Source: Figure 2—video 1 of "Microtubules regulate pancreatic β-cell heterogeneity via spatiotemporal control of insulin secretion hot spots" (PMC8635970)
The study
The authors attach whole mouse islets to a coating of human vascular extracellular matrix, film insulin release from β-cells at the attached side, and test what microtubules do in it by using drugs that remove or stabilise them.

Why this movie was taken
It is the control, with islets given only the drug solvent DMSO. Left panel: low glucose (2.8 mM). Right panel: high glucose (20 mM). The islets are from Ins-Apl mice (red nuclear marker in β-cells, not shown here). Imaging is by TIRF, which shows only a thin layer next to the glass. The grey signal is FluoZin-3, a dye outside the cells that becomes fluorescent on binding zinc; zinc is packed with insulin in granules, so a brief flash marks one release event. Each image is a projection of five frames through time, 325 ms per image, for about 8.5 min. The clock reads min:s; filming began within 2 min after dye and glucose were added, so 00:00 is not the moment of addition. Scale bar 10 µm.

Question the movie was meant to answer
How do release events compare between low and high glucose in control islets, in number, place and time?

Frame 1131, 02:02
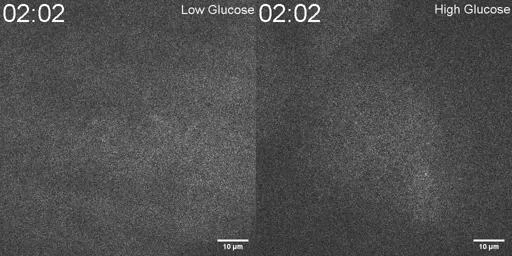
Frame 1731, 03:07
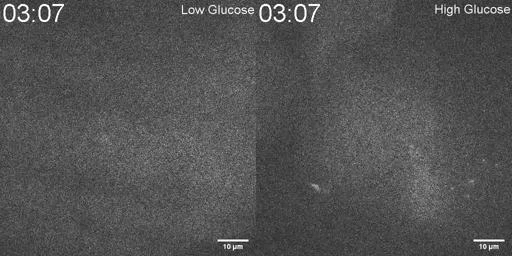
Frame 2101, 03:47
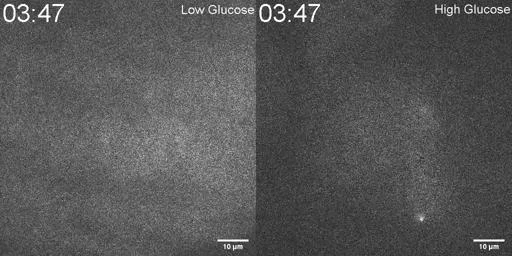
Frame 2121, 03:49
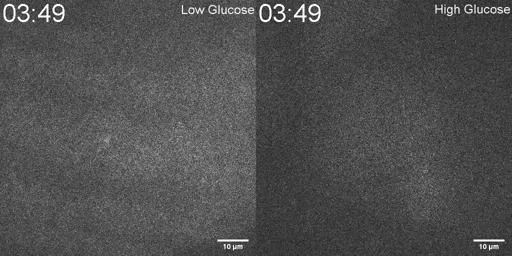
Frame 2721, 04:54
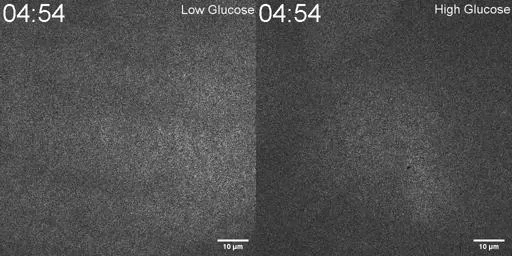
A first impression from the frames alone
The late hot spot sits on a sharp-edged bright or dark structure already there in the first minute. Seen: at 00:58 (frame 548) a very bright, hard-edged, irregular patch a few micrometres wide appears, which the notes do not describe. Measured on the contact sheets, it lies about 2 µm from the centre of the large 06:16 cloud. Tiny dark or mottled marks recur at nearly the same place at 02:42, 02:57, 03:12, 03:57, 04:12 and 06:10, and dark pixels sit inside the 06:16 cloud. The notes set these marks aside as misrendered subtraction and treat the 05:53-08:07 hot spot as separate. Inference: the patch that later dominates secretion may have had unusually high baseline FluoZin-3 signal, near detector saturation, for minutes. It could be a crevice or cell junction that traps zinc, an insulin-zinc core dissolving slowly in an open granule, or a site that was secreting heavily from the start and was hidden by clipping. In the last case, the late narrowing to one site would partly be the unmasking of an old one.

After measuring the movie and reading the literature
One sharp zinc spot near the hot spot
In one glucose-stimulated control islet, a small sharply bounded spot beside the later insulin-release hot spot filled with zinc signal at least eight times and in three of these stayed very bright for about 5-9 seconds, long enough to clip the picture.

The test that would decide the biology, the raw stack with a membrane label, cannot be run here, and one test came out against the wider claim. Two other sharp-edged sites in the same islet show no lasting signal after their flashes. What follows is about one site in one islet.

Seen: at 00:58 a dog-bone patch of about 7 µm² appears in one image with almost no halo. At 1-1.6 µm outside half-maximum it carries 2-3% of peak, against 13-32% for six large clouds and 6-20% for eight small flashes. The same outline fills at least eight times up to 4:48: five seen bright, three inferred from dark cores only. In three of eight the dark core lasts about 5-9 s; the 00:58 filling was gone in under 2 s. The core test is positive in 25 of 600 images and averages 0.02 at 492 shifted places.

The authors subtracted successive images and took a five-frame maximum. A pixel at the top of the range then gives zero difference and looks dark. This predicts a bright rim round a dark centre, seen in two of five bright fillings, and a dark area that shrinks at constant depth, also seen. Bright and dark marks are therefore best read as one real, very bright structure plus clipping. The dark floor lies below the estimated zero level, so this is strong but not proof.

The baseline idea is half right. In the first minute the site is slightly brighter than its ring, at the top of the control range, with no clipped pixels. Through much of 3:08-4:46 it looks partly clipped. It is unclipped again for about a minute before the late clouds begin. Unmasking is thus unlikely to explain the late narrowing. The late clouds centre 2.9 µm away, but the two places are not independent: in Fig. 3B, which by outline appears to be this islet upside down, both fall in one published cluster. The other sharp-edged sites also appear to be counted there as ordinary events.

Untested: the cause. A confined pocket fits the fixed outline, absent halo and slow loss at this site; compound release or a leaky fragment could do the same. Filling is not tied to neighbouring clouds (2 of 8, p=0.30).

Nocodazole and taxol high-glucose panels have clipped areas too, which might hide events there; low-glucose panels have too few flashes to compare. The nearest opened paper is the source itself, which mentions non-round events and donuts but not refilling, retention or clipping in the parts read. The literature search was short.

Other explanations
Compound release leaving a large open cavity with dissolving cores: 18%. For: irregular shape, slow loss. Against: same outline refills over 4 min.
Dye-permeable or dying fragment, or other zinc-binding object: 20%. For: fixed shape, slowly raised baseline, no lasting signal at other sharp sites. Against: sudden repeated rises.
Extra dense release site in the same hot spot, with sharp edges exaggerated by clipping: 7%. For: same published cluster. Against: 00:58 patch has no halo although the pixels around it were not clipped.
Object moving in the TIRF layer or focus change: 3%. Against: fixed outline, neighbours unchanged.
Pure compression or splice artefact: under 2%. Against: recurrence with shifted-place control.
Dark as true dimming: possible in part; diffuse dark discs follow clouds (frames 65, 217), without bright rim or flat floor.
Zinc arriving from neighbouring clouds: 2 of 8 fillings have a cloud within one sampled image, chance 1.1, p=0.30; not supported, low power.

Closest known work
Nearest opened: PMC8635970 (source). Same site appears to be counted inside a published cluster; non-round events and donuts are noted. Left as new: the same sharp outline refilling 8 times, 5-9 s persistence in 3, and clipping there.
PMC10250740 (opened at keywords): review of hot spots as secreting adhesions; repeated release at fixed places, no confined zinc in passages read.
PMC4079948 (opened at keywords): granule fusion targeted to vasculature in intact islets; mentions possible lateral secretion; no slow fixed pocket in passages read.
PMC7985533 (opened at keywords): in vivo ZIMIR zinc imaging; no fixed pocket in passages read.
PMC11795275 (abstract only): compound exocytosis in human β-cells, different probe.
PMC6557626 (abstract only): restricted fusion pores slow release of single granules.

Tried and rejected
Near-clipping in the first minute: not seen, only a slight excess. Unmasking as main cause of late narrowing: timing and small area speak against it; my earlier argument that 2.9 µm exceeds the 1.44 µm cluster radius is withdrawn, since clusters chain and Fig. 3B puts both in one. A class of slow sharp-edged pockets: withdrawn, no lasting signal at two other sites. Coupling to nearby clouds: p=0.30. One round flash (frame 945) also passes the hard-edge filter, so the filter is not specific. Registering figure 4 video 1: inconsistent. Zero level from noise: above the dark floors in both panels, so absolute clipping cannot be proved from this file. Raw-stack and membrane-label tests cannot be run.

